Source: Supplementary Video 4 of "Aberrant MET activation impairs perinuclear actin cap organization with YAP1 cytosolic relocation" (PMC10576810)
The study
The authors ask how the receptor tyrosine kinase MET affects the actin cytoskeleton, nuclear shape and cell movement. They use LoVo human colorectal cancer cells, which naturally carry an uncleaved, constitutively active MET (called MET+), and compare them with LoVo cells in which MET was knocked out by CRISPR/Cas9.

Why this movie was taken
It is part of the live, label-free imaging of MET+ cells (not the knock-out). The method is optical diffraction tomography (ODT), 60x water immersion, which maps refractive index inside living cells; the grey level is taken to report refractive index (brighter = higher), not a fluorescent marker. The methods say planes through the cell centre were used for time-lapses, but also mention maximum intensity projections; which is shown here is not stated. Single panel. Images every 10 min for a total of 3 h; no clock or scale bar is visible in the first and last frames.

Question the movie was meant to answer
How are the structures visible inside living MET+ cells distributed within and among the cells, and does this change over time?

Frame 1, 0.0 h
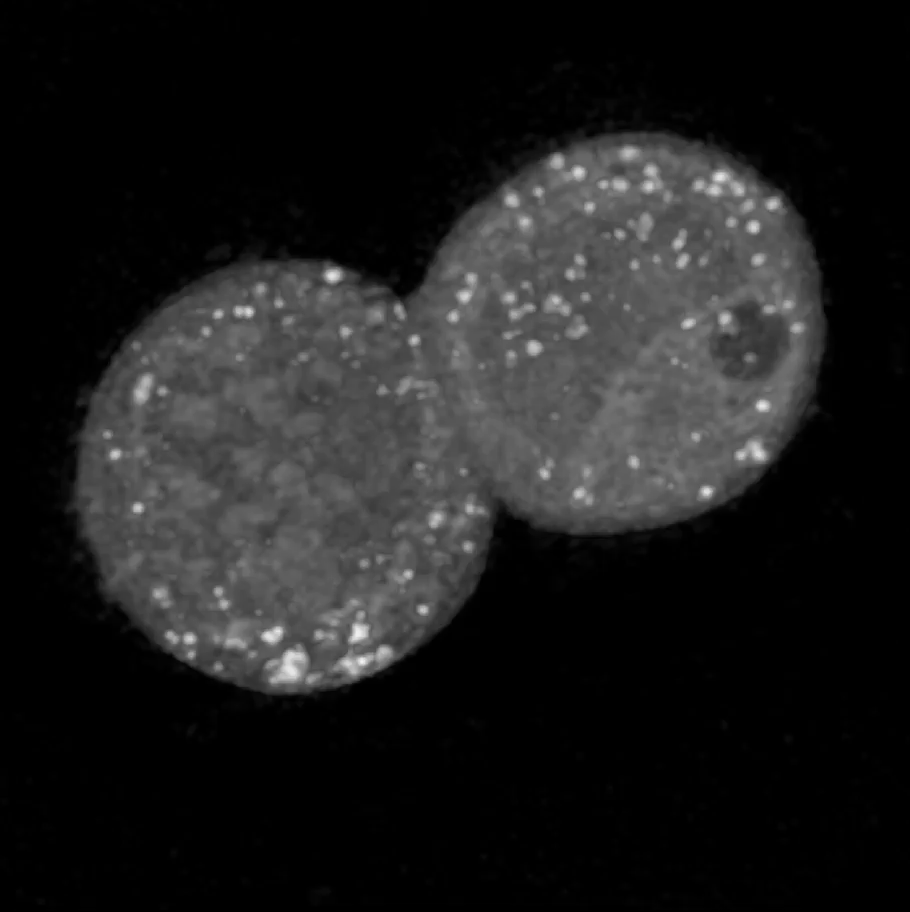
These are two living LoVo colorectal cancer cells whose MET receptor stays uncleaved yet constitutively active. In other epithelial cells, MET signals through routes such as PI3K, Rac and Ras–ERK to remodel actin and loosen or rebuild contacts. The cortex and cytoskeleton also help position organelles and shape the nucleus. The experiment asks where internal structures sit in such cells and whether they move over 3 h. Contrast is refractive index, which mainly tracks how concentrated protein and lipid are, so no structure is identified by a specific marker.

At the start the pair is rounded and joined along a broad contact, with smooth outlines and no obvious lamellipodia, so neither cell looks spread or migrating. They could be sisters or simply adherent neighbours. Both hold many dense granules, probably lipid droplets, perhaps with some lysosomes. In one cell these gather in clumps at the edge away from its partner, around an interior filled with dense blotches and lacking a clear nuclear border. The blotches are probably condensing chromosomes, which would make this a cell rounded for mitosis. The other cell scatters its granules near the periphery and over a smoother, less dense region with a distinct border, probably its nucleus, since nucleoplasm is less dense than cytoplasm in other human cells [PMC7732746]. It also carries a round, low-index compartment outside that region, most likely a fluid-filled vacuole, with a few granules in or over it. Granule distribution is therefore already uneven within and between the cells.

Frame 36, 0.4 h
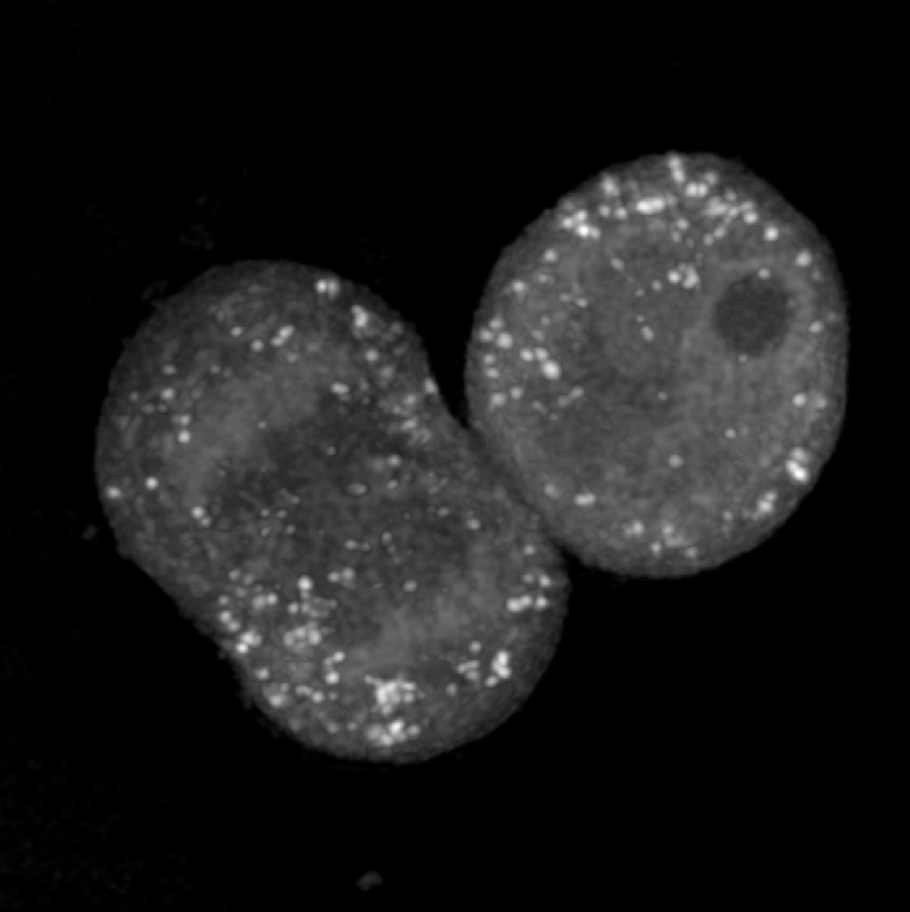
The cell with the clumped granules is dividing. It is still round at 0.3 h, but its dense blotches have gathered into one band across the middle, flanked by clearer zones, most likely chromosomes aligned at metaphase. By 0.4 h it has elongated into two lobes with a shallow waist. Two denser bands, nearly parallel to the earlier one, lie across its long axis, separated by a low-index zone. These are most likely sister chromatids in late anaphase, pulled and pushed apart by the spindle (not resolved here) along an axis already set at metaphase. An actomyosin ring is probably starting to furrow the cortex between them.

The granules redistribute with the cytoplasm. Most lie outside the chromatid bands and small ones occupy the interzone. The two future daughters hold similar numbers, but the larger clumps fall mainly into one, so its total granule signal is about one and a half times the other's. The neighbour stays undivided, keeps its vacuole, and remains attached over a reoriented contact. Its low-index nucleus now shows a paler body inside, probably a nucleolus, which suits interphase or early prophase. Its granules look more peripheral, though a focal shift could contribute.

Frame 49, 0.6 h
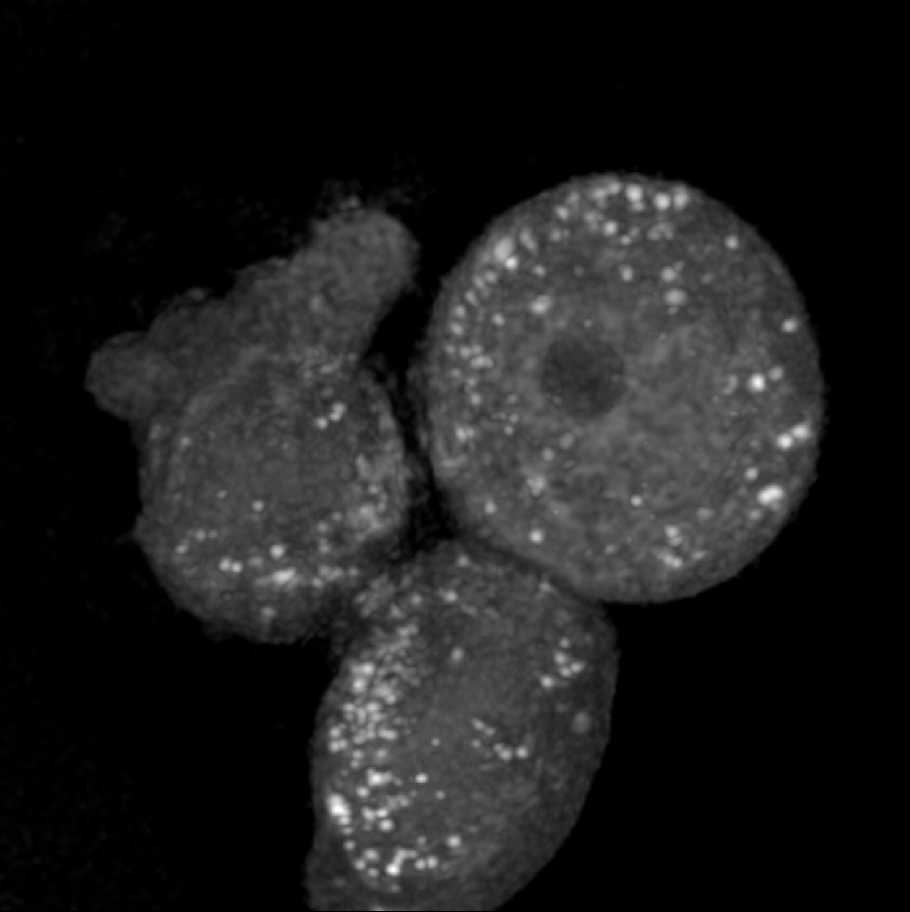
The dividing cell has cleaved. Within roughly 10 min the shallow waist has closed down to a narrow, granule-speckled junction between two daughters, a speed that fits an actomyosin ring constricting. The chromatid bands are gone; each daughter instead has a smoother, granule-poor central region, probably its decondensing, re-forming nucleus. Abscission cannot be judged, and a thin midbody bridge probably persists.

The daughters are losing their mitotic roundness. One extends blunt, granule-free lobes away from its sister, probably polar blebs. In HeLa cells, blebs are largely confined to the poles in anaphase, and such blebs are thought to relieve pressure imbalance while the furrow closes [PMC8065111]. Early spreading is the alternative. MET knock-out cells in the same study push out similar lobes as they divide, so active MET is not needed for them.

The elongated daughter holds the larger granule clumps, packed along one flank, and nearly twice the granule signal, though the counts are closer. Its sister's granules lie mostly toward the cleavage site. In the undivided neighbour, the nuclear border can no longer be traced and the vacuole has moved from the edge to near the centre, where the nucleus had been. It may therefore be entering mitosis, though rotation or a focal shift could contribute.

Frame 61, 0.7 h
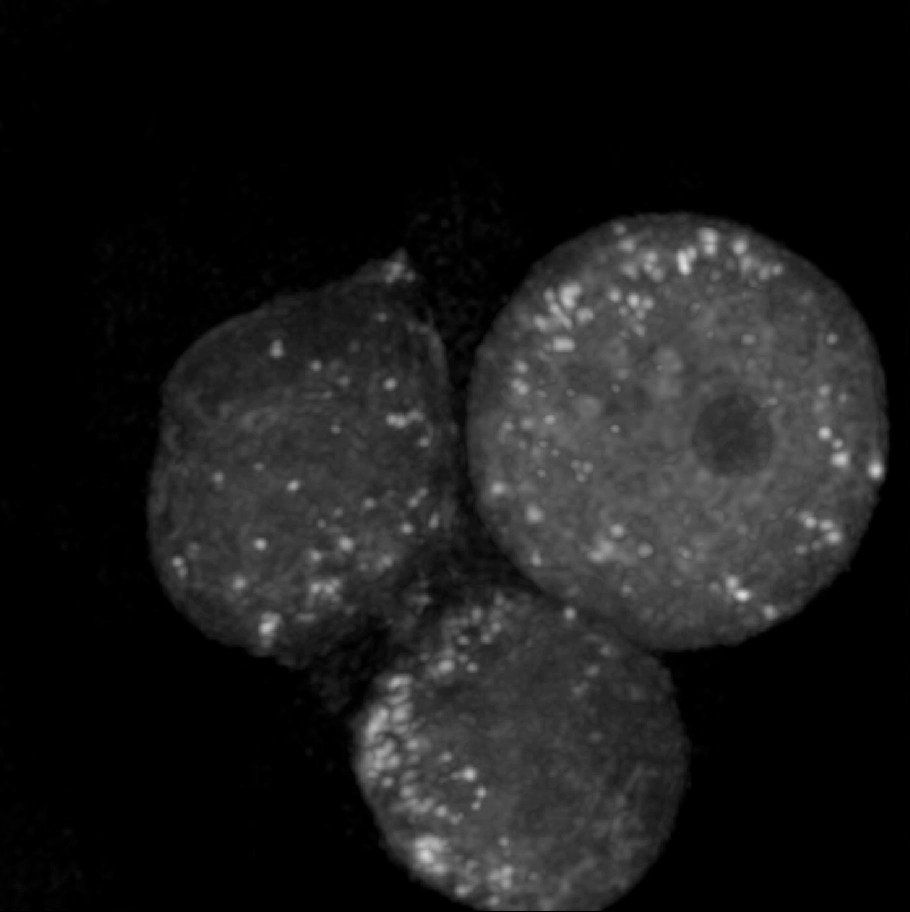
The daughter that had pushed out lobes has pulled them back into one smooth, rounded body, leaving only a small granule-bearing point on the side away from its sister. Retraction within about 10 min favours transient polar blebs over early spreading. In other cells, actin reassembles under a bleb's membrane and myosin II pulls it in, which probably happened here. The reclaimed cap is still less dense, but a few granules have entered it, so cytoplasm is remixing.

Its sister has shortened from an elongated to a round outline, perhaps as cortical tension evens out. Its granules remain packed along one flank. The two daughters now show nearly equal granule counts and signal, although the rounder one is slightly cut off by the field edge. The earlier difference may therefore have reflected large clumps and depth, more than unequal inheritance. Whether a bridge still joins them is unresolved.

In the undivided neighbour, the vacuole has crossed to the other side of centre at similar size, while most bright granules stay peripheral. No bordered nucleus has returned, which fits mitotic entry with the contents free to rotate. Paler round bodies lie in the interior; they could be clumped chromosomes or nucleoli, and a focal shift may have revealed them.

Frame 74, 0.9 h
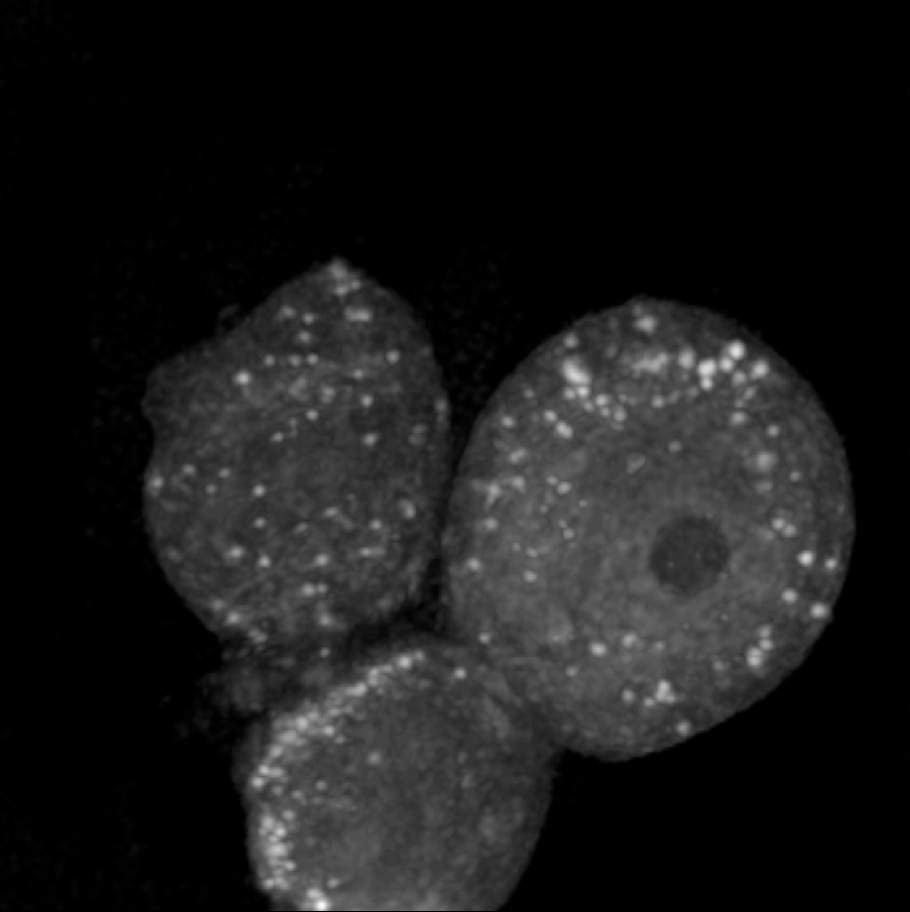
The daughter that retracted its lobes has now largely remixed its cytoplasm. Its granules, previously concentrated toward the cleavage side, are scattered through the body and into the reclaimed cap. Diffusion, cortical flow and motor transport on a rebuilding microtubule array could all contribute. It keeps a granule-bearing point and has gained a blunt shoulder on its outer flank, so its cortex is still remodelling.

Its sister does the opposite: its granules are drawn into a narrow crescent under the cortex, along the outer flank and the side facing its sister. Exclusion by an expanding nucleus, or tethering near the cortex, might hold them there. Faint, low-index material persists in the cleft between them, perhaps small blebs or bridge remnants.

The undivided neighbour has become more ovoid and fits more closely against both daughters, suggesting tighter packing or adhesion. Its vacuole and main granule cluster shift little relative to the cell, so internal rotation has apparently slowed. The pale bodies are no longer distinct, and no sharply bordered nucleus has reappeared. This still fits a cell in mitosis, but chromosomes are not resolved and the focal plane may have changed.

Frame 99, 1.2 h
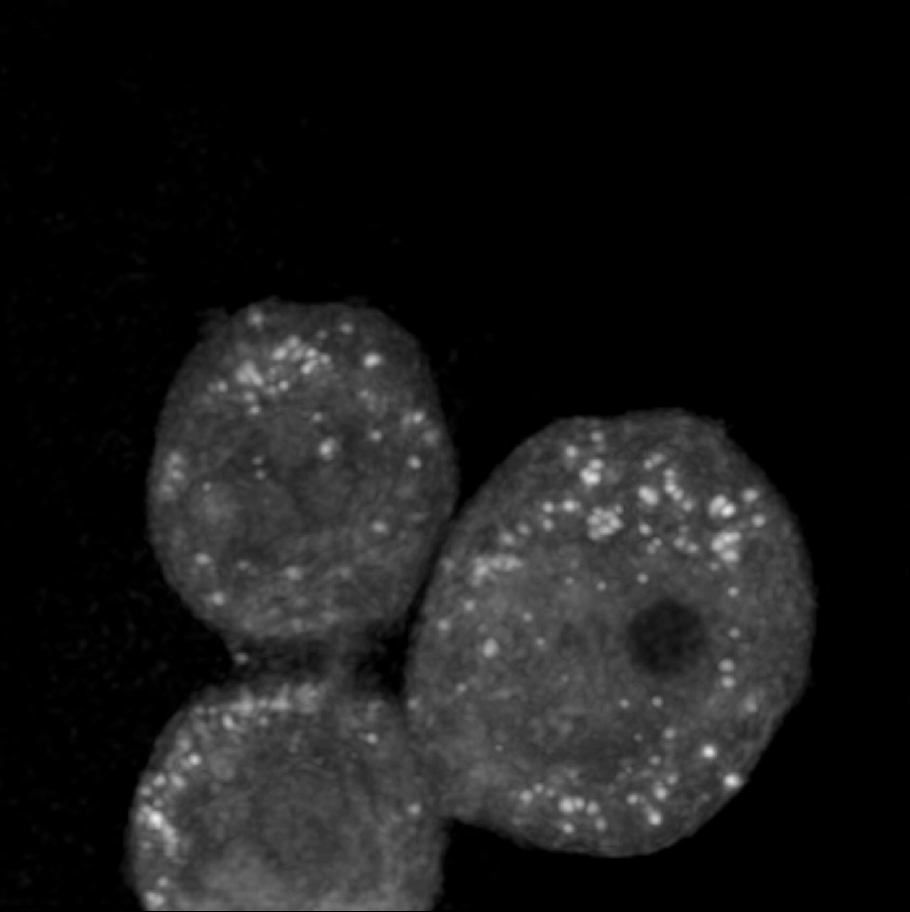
The divided cell's daughters are settling into an interphase-like layout. The less granular-looking daughter has lost its point and shoulder, mostly by 1.0 h, so these were transient cortical distortions. Its scattered granules have gathered into a cap at the pole away from its sister, then a tighter clump. This leaves a sparser centre that is probably the nucleus, where faint paler bodies, possibly new nucleoli, appear. Dynein transport toward a centrosome could collect the granules, as in other cells, while the expanding nucleus excludes them. Its sister's subcortical crescent loosens but persists along the same sides. Low-index material still spans the cleft, possibly including a bridge.

The undivided neighbour has slid along the daughters toward the other one, mostly by 1.0 h, suggesting pliable contacts. It stays large, with a cross-section about 1.7 times that of the less granular daughter, and still shows no sharply bordered nucleus. A prolonged mitosis, perhaps in prometaphase or metaphase, is therefore likely, although no plate is clear. Its granules line up in an arc beneath a granule-poor rim, then break into deeper clusters, so their clustering is dynamic. Its vacuole looks less dense, with the specks gone, perhaps because focus changed.

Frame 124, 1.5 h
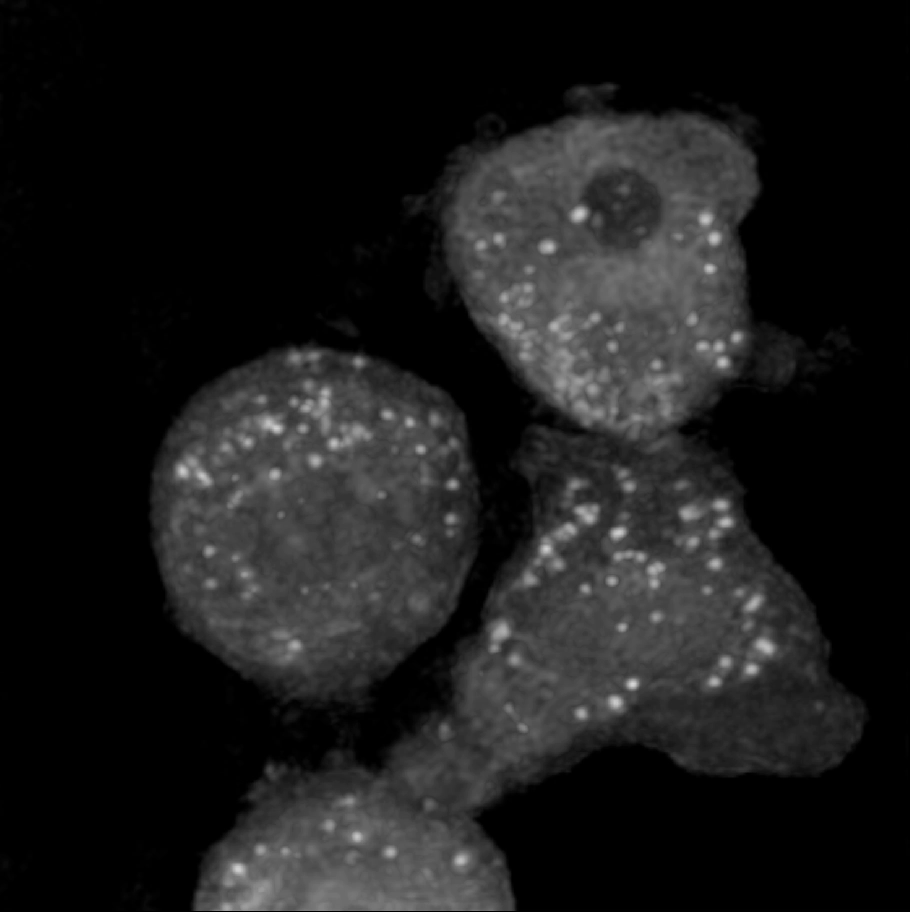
The vacuolated neighbour has probably divided. By 1.3 h it had barely rearranged, while one earlier daughter packed its subcortical crescent into a denser flank patch and the other kept its granule cap. By 1.5 h there are four cells. The vacuole sits at unchanged size in a much smaller cell, and an angular cell of similar size touches it. Each has about two thirds of the old cell's cross-section, as expected when a volume is halved. Loss of the nuclear border since about 0.6 h points the same way. The anaphase fell between images, as it could in 10 min: the first division also went from a shallow waist to two daughters in one interval. A newcomer cannot be formally excluded, but would not explain the vacuolated cell's shrinkage. The rounded capped cell and the partly visible lower cell match the two earlier daughters.

The angular cell pushes out a broad granule-free lobe and an arm reaching the lower cell, both away from the vacuolated cell, which itself bears a lobe and small blebs mainly on its far side. This repeats the polar blebbing of the first division. A dense band beside the vacuole may be separated chromatin, and the angular cell's smooth centre a re-forming nucleus. The vacuolated cell's granules concentrate toward its probable sister. Active MET need not cause these lobes, because dividing MET knock-out cells in the same study make them too.

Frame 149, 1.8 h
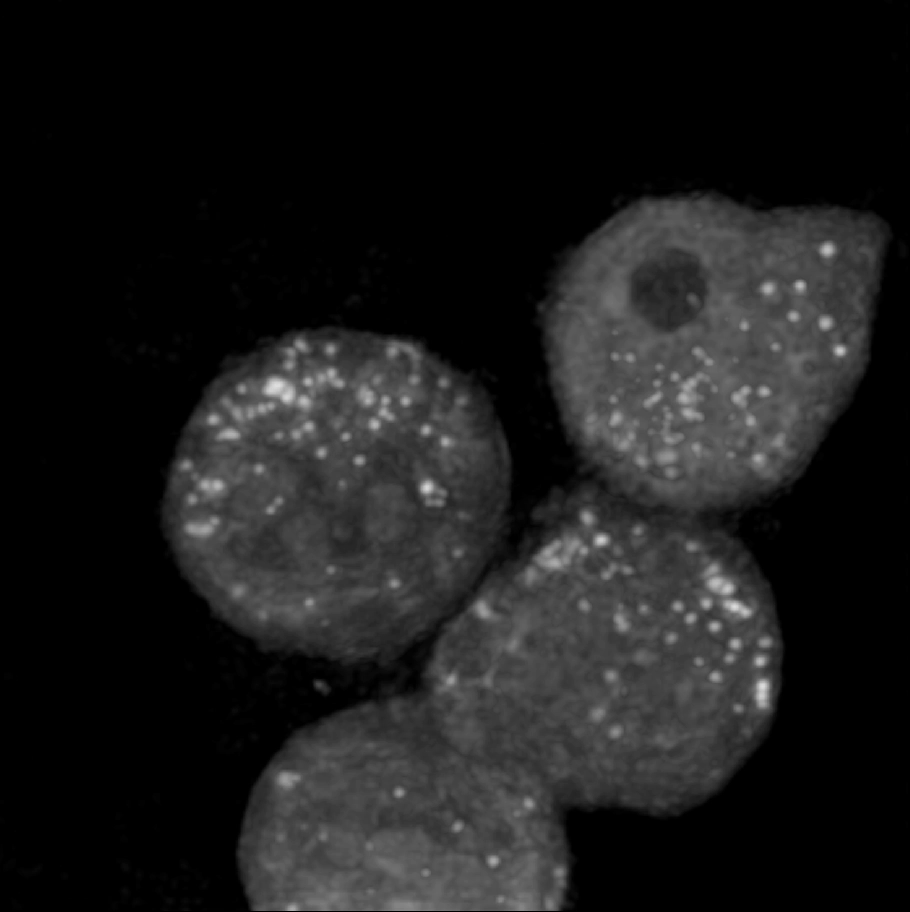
The angular cell has withdrawn its protrusions and rounded up, as a daughter does when its polar blebs retract after cleavage. By 1.6 h its granule-free lobe is nearly gone and the arm to the lower neighbour has become a broad contact; by 1.8 h its outline is mostly smooth. Actomyosin contraction probably pulled these in, although a higher focal plane could hide thin parts. It and the vacuolated cell are nearly equal in cross-section, as expected of sisters, and low-index material joins them at the presumed cleavage site at 1.6 h, possibly including a bridge. Neither yet shows a clear nucleus. The angular cell's granules now line the cortex facing the vacuolated cell and the outer flank.

The vacuolated cell loses its blebs and rounds by 1.6 h, then extends a blunt point by 1.8 h. Larger granules occupy this extension, unlike the earlier empty lobes, while the small ones at the contact loosen inward. Its vacuole keeps its size. Its cortex is therefore still unsettled about 20 min after the probable cleavage.

The granule-capped cell keeps its polarity, and paler bodies, possibly nucleoli, are now clear in its granule-poor centre. This suits a cell whose own division came nearly an hour earlier. All four cells remain traceable.

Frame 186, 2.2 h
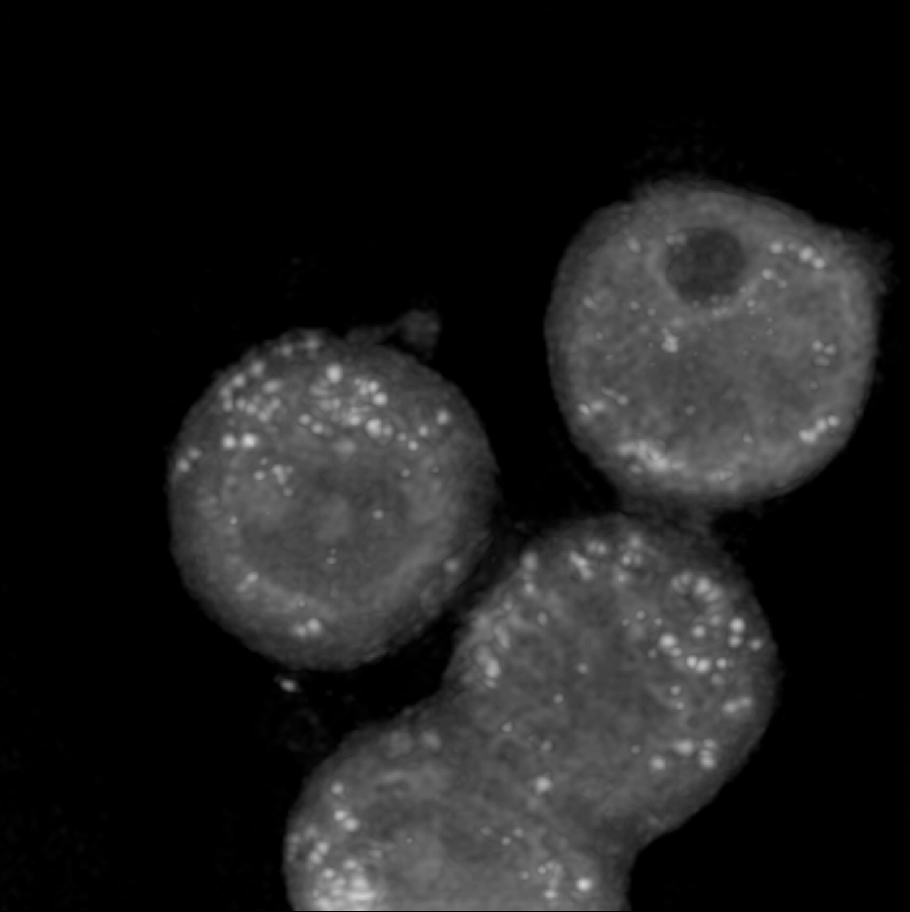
The vacuolated cell repeatedly pushes out and withdraws its cortex, then rounds up. Its blunt point narrows by 1.9 h to a necked bulge holding a granule, which looks more like a bleb than a spreading lamella. By 2.1 h the cell is angular with new corners, and by 2.2 h nearly smooth. Local cortical weakening followed by actomyosin contraction probably drives this cycle. Its granules meanwhile clear from the middle to the cortex, mainly beside the middle cell, exposing a smooth, lower-index region next to an unchanged vacuole. This is probably its nucleus re-forming after division, though a focal shift could exaggerate the clearing.

The granule-capped cell keeps its polarity around a clearer nucleus-like centre with a probable nucleolus. Pale, stalked material appears outside its cap at 1.9 and 2.2 h but not 2.1 h, so it may be a small bleb or drifting debris.

The middle cell stays rounded with cortical granules, and a less dense centre emerges in it by 2.1–2.2 h, about when the vacuolated cell's does. Such matched timing fits two sisters rebuilding nuclei together. It keeps its broad contact with the lower cell, whose granules now flank a sparser centre.

